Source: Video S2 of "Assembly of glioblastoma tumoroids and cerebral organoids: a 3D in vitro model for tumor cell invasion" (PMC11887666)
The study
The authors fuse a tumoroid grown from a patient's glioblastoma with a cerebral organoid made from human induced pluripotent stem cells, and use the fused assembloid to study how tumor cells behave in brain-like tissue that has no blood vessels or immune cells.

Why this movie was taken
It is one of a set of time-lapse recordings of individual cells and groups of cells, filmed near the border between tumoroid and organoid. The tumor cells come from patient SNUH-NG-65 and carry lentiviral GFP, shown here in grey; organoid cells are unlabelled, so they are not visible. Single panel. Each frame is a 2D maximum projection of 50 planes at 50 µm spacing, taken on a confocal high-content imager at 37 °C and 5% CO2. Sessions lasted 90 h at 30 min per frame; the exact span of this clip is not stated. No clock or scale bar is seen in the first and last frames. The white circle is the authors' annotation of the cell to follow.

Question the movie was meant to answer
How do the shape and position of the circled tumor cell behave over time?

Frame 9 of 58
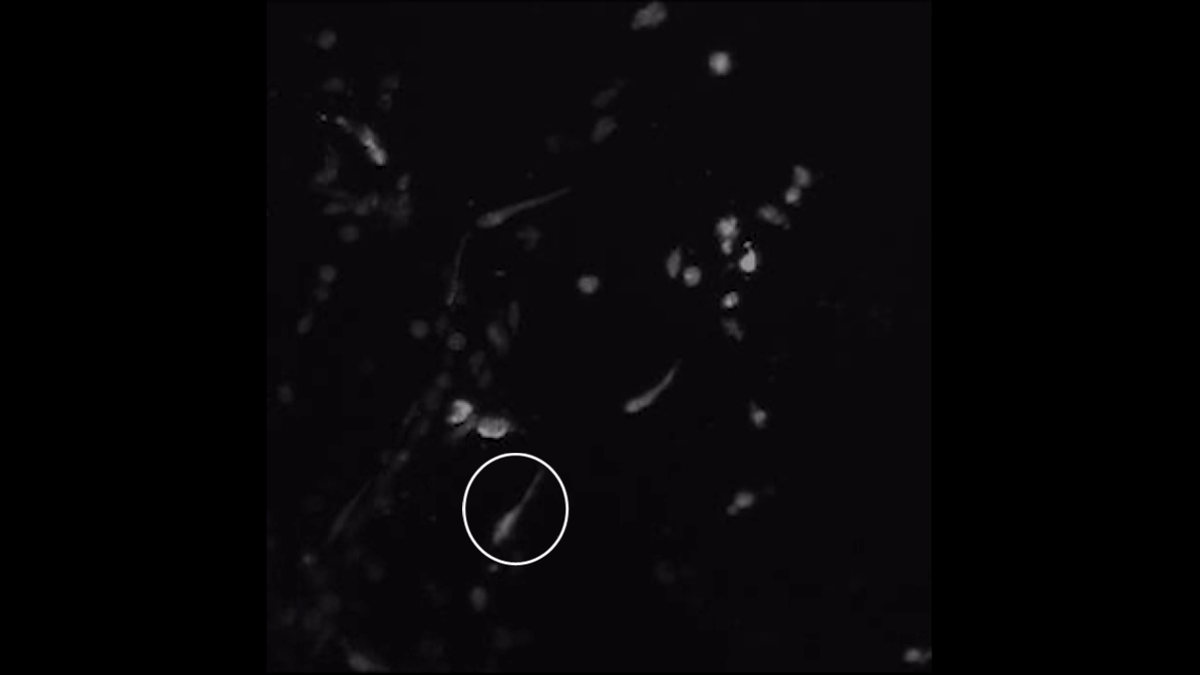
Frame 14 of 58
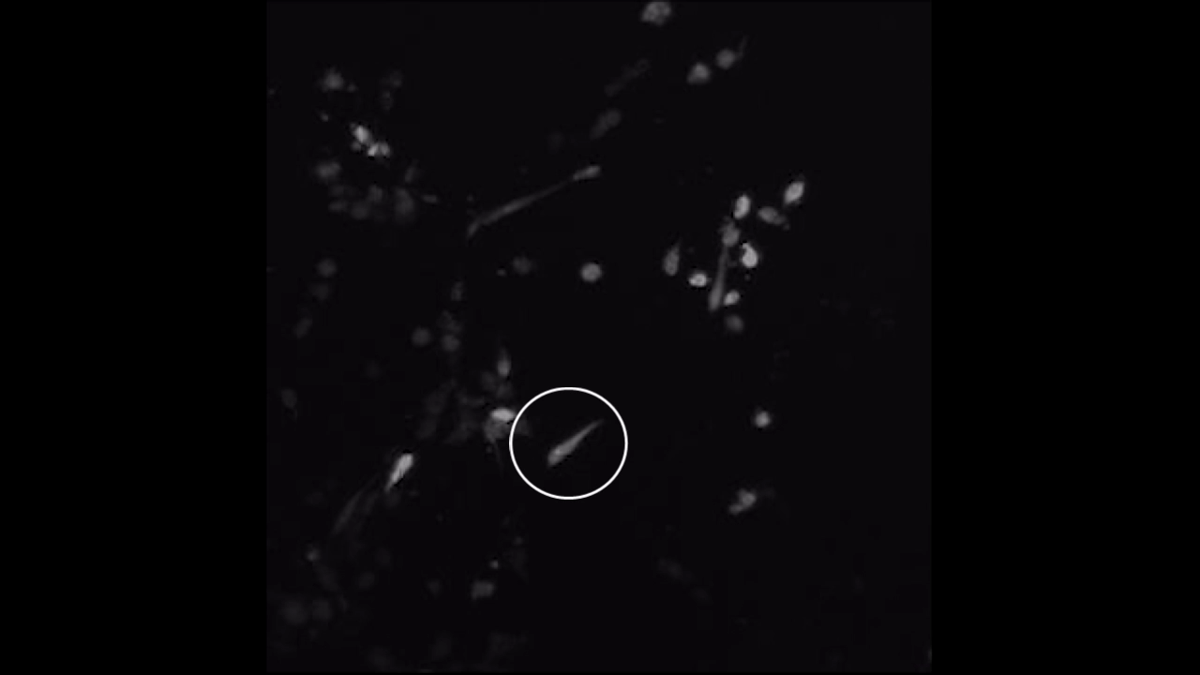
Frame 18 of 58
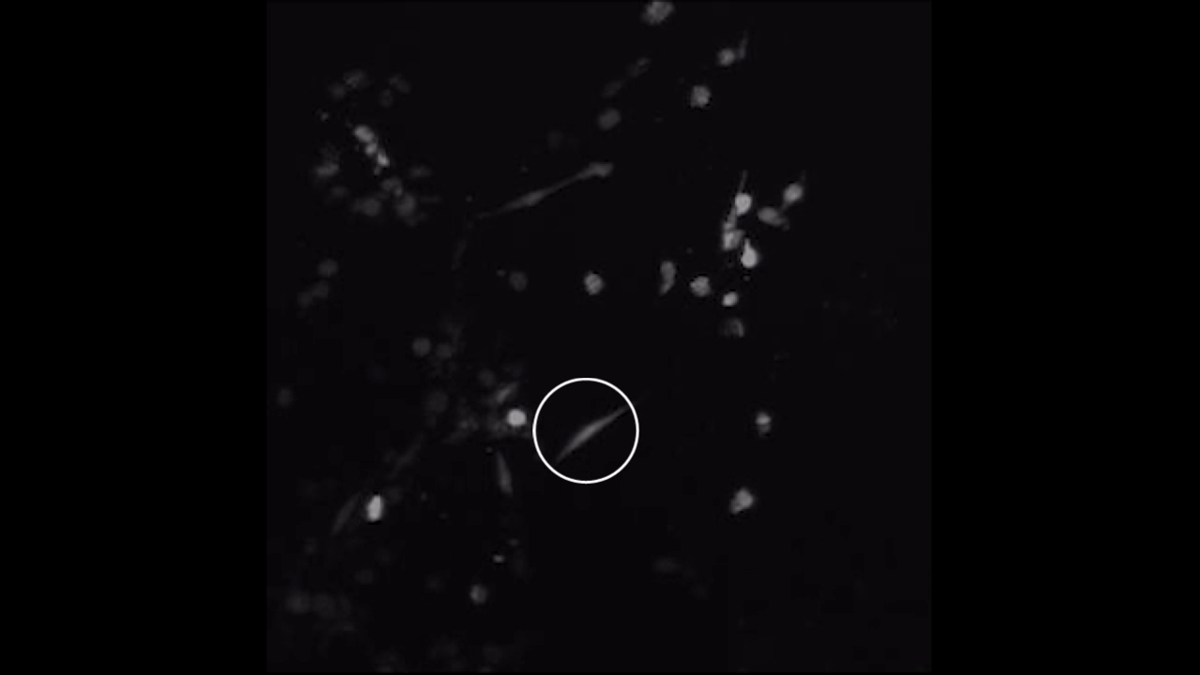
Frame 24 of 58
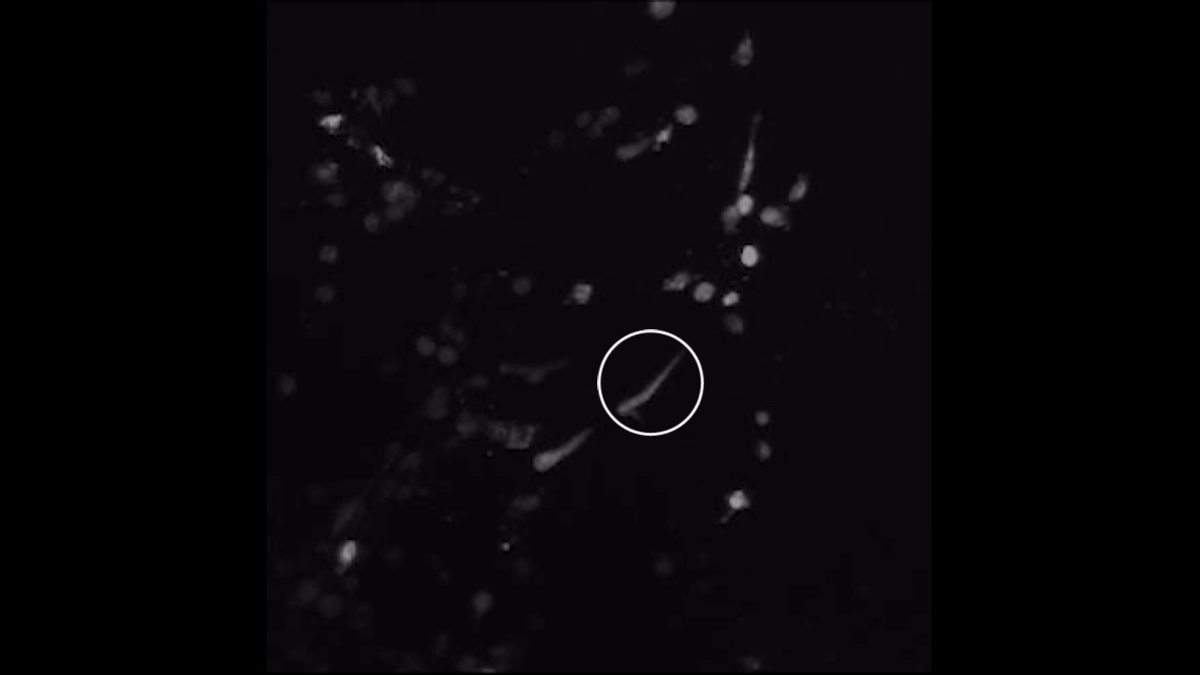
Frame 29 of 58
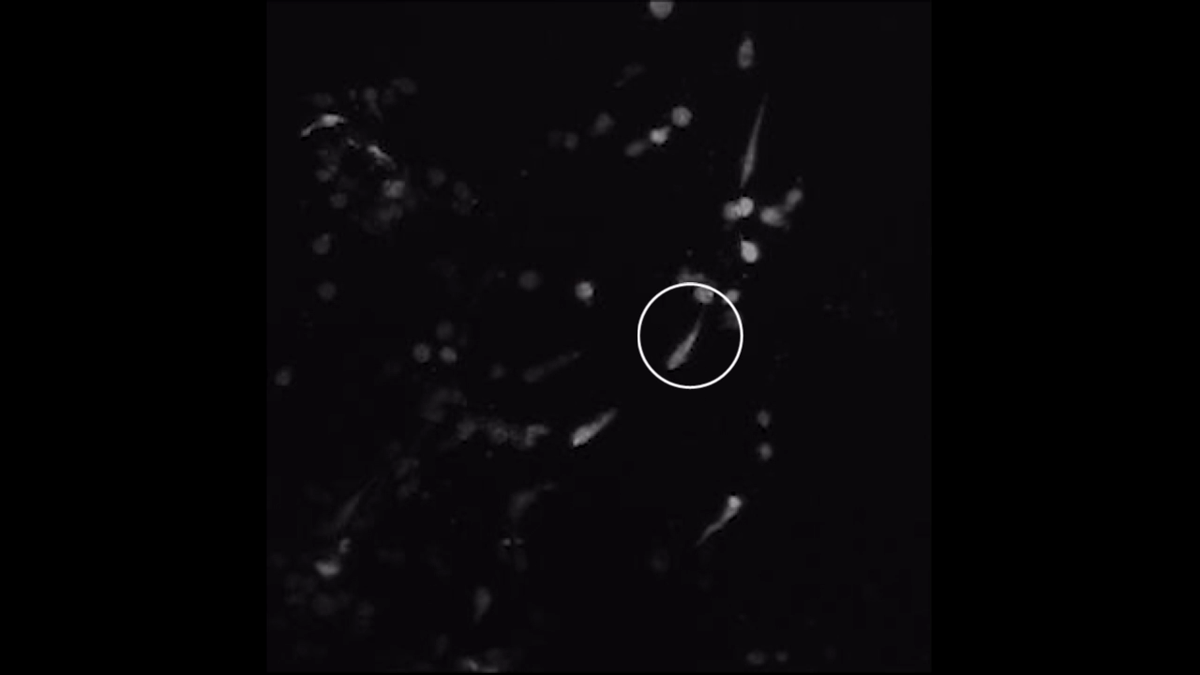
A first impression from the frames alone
At least three tumor cells use the same curved route one after another, two of them through nearly the same gap. Seen: the faster neighbour passes three points at about frames 4, 9 and 12. The circled cell passes almost the same points at about frames 18, 24 and 28, with the same spindle shape and a similar heading. The faster neighbour then stretches between the round cells at frame 14, and the circled cell does so in nearly the same place at frames 35-41. The follower reaches the middle of this route by 54-58, with a fainter spindle just ahead of it at 54-56. The notes reported reuse by the follower but not that the faster neighbour had already taken this path. Known: glioma cells follow pre-existing structures, and cells can also remodel matrix into paths for others. Inference: with no vessels here, the guide could be a neurite bundle, a tissue boundary, a channel opened by the first cell, or matrix it left behind. The close overlap, including the bend, makes a narrow physical track more likely than a diffuse cue.

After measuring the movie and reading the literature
Three tumour cells share one narrow curved route
In one film of lab-grown brain tissue without blood vessels, three brain-tumour cells moved one after another along nearly the same bending line, about as narrow as a cell, which suggests that something unseen in the tissue guides them.

What cannot be settled comes first. The movie is a maximum projection with 50 um steps, shows only GFP, and no z-stack is available, so shared depth and the nature of any guide are untested.

What is seen: three spindle cells cross a dark field one after another. The movie holds 18 distinct images, the rest being held frames. I fitted a curve to the first cell, the faster neighbour, at frames 4-11. Both later cells then follow it: 16 of 16 positions lie within 10.4 px, the circled cell within 5 px and turning its long axis through the bend. The first two cells are about 13-15 px wide. After the neighbour has passed, 95.5% of GFP in the chosen dark box lies within 16 px of its curve, in 22.8% of the area; randomly placed curves rarely capture as much at 12 px (p=0.016).

What went against it: rotating the circled track within similar headings is not significant (p=0.076 at +/-30 degrees). The box was chosen after looking, and some dim spots just above it lie off the path. The follower runs 7-10 px to one side, and tissue creep does not cleanly explain this, because reference objects move in different directions. Spindles also leave the round-cell group by two exits.

What is inferred: a narrow guide in the tissue, older than the neighbour's passage, is the best explanation (0.55). A spindle lies in the gap between round cells at frames 1-4, before the neighbour, so the neighbour did not open that part. Two cells from different starting places merge at a junction, and one of the three seems to retreat and advance along the line, if its identity is right. Matrix or a channel left by an earlier tumour cell, a dim tumour microtube or a diffuse cue remain possible.

None of three other movies shows clear reuse, but none has a comparable sparse field. The paper describes this clip only as round-to-spindle movement, and Fig. 2B shows the cells without comment. Figs 2, 3 and 4 and the supplementary tables were opened. The nearest published results are glioblastoma cells moving along microtubes and along organoid axons. This is therefore a new case of a known kind: serial use of one curved line without vessels. Staining that line for neurites, F-actin, fibronectin and tenascin C, with the raw stack, would decide it.

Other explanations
1. Channel or matrix left by an earlier tumour cell. For: invading cells upregulate FN1 and TNC. Against: for the neighbour as maker, the f1-4 spindle; an earlier cell, including that one, cannot be excluded. 0.20. 
2. Tumour microtube as rail. For: long microtubes at the front (Fig. 3); cells migrate along them in PMC12916726. Against: no continuous GFP line by eye between passages; not measured, and weak signal may be lost in display scaling. 0.12. 
3. Shared direction from a diffuse cue, or overlap of cells at different depths. For: +/-30 degree null p=0.076, depth untested. Against: 2 of 2 later cells match position and bend as well as heading. 0.10. 
4. Artefact or same cell counted twice. Neighbour and circled cell are visible together at f4-11, circled cell and follower at f24-28. Neighbour and follower are not proven distinct by co-visibility; being one cell would need it to return past the circled cell unseen. 0.03.

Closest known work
Nearest: PMC12916726 (opened, passages): glioblastoma neurosphere cells filmed migrating along tumour microtubes, compared with free cells; same rail-like motion, but in culture plates with visible microtubes. 
PMC10882168 (opened, passages): GFP glioblastoma cells migrate along axons of dorsal forebrain organoids; same kind of host; passages read do not describe successive use of one track. 
PMC6503361 (opened, passages): human glioma stem cells migrate along axon bundles in mouse slices; daughter cells reverse after division; vascularised tissue. 
PMC6818150 (opened, passages): U251 cells in mouse slices follow vessels rather than white matter, 44% not closely associated with vessels. 
PMC13059114 (opened, passages): glioblastoma assembloids with more directed trajectories and flock-like movement; no shared single-file route in passages read. 
PMC10431708 (abstract only): fibroblast-deposited tracks steer cancer cells. PMC10980809 (abstract only): microtracks as innate paths. 
Left as new: three cells in sequence on one projected curved line in vessel-free organoid tissue, guide unseen.

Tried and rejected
Checked and rejected as the cause of the overlap: repeated frames and whole-image drift. Not supported: a uniform tissue creep as the reason for the follower's side offset, since reference objects move in different directions. Not significant: heading-limited rotations of the circled track. Not shown: a single common exit; spindles leave at x about 749 (f28) and 722 (f54). Not measured: dim GFP along the path between passages, judged by eye only. The p values are descriptive because box and curve were chosen after looking.

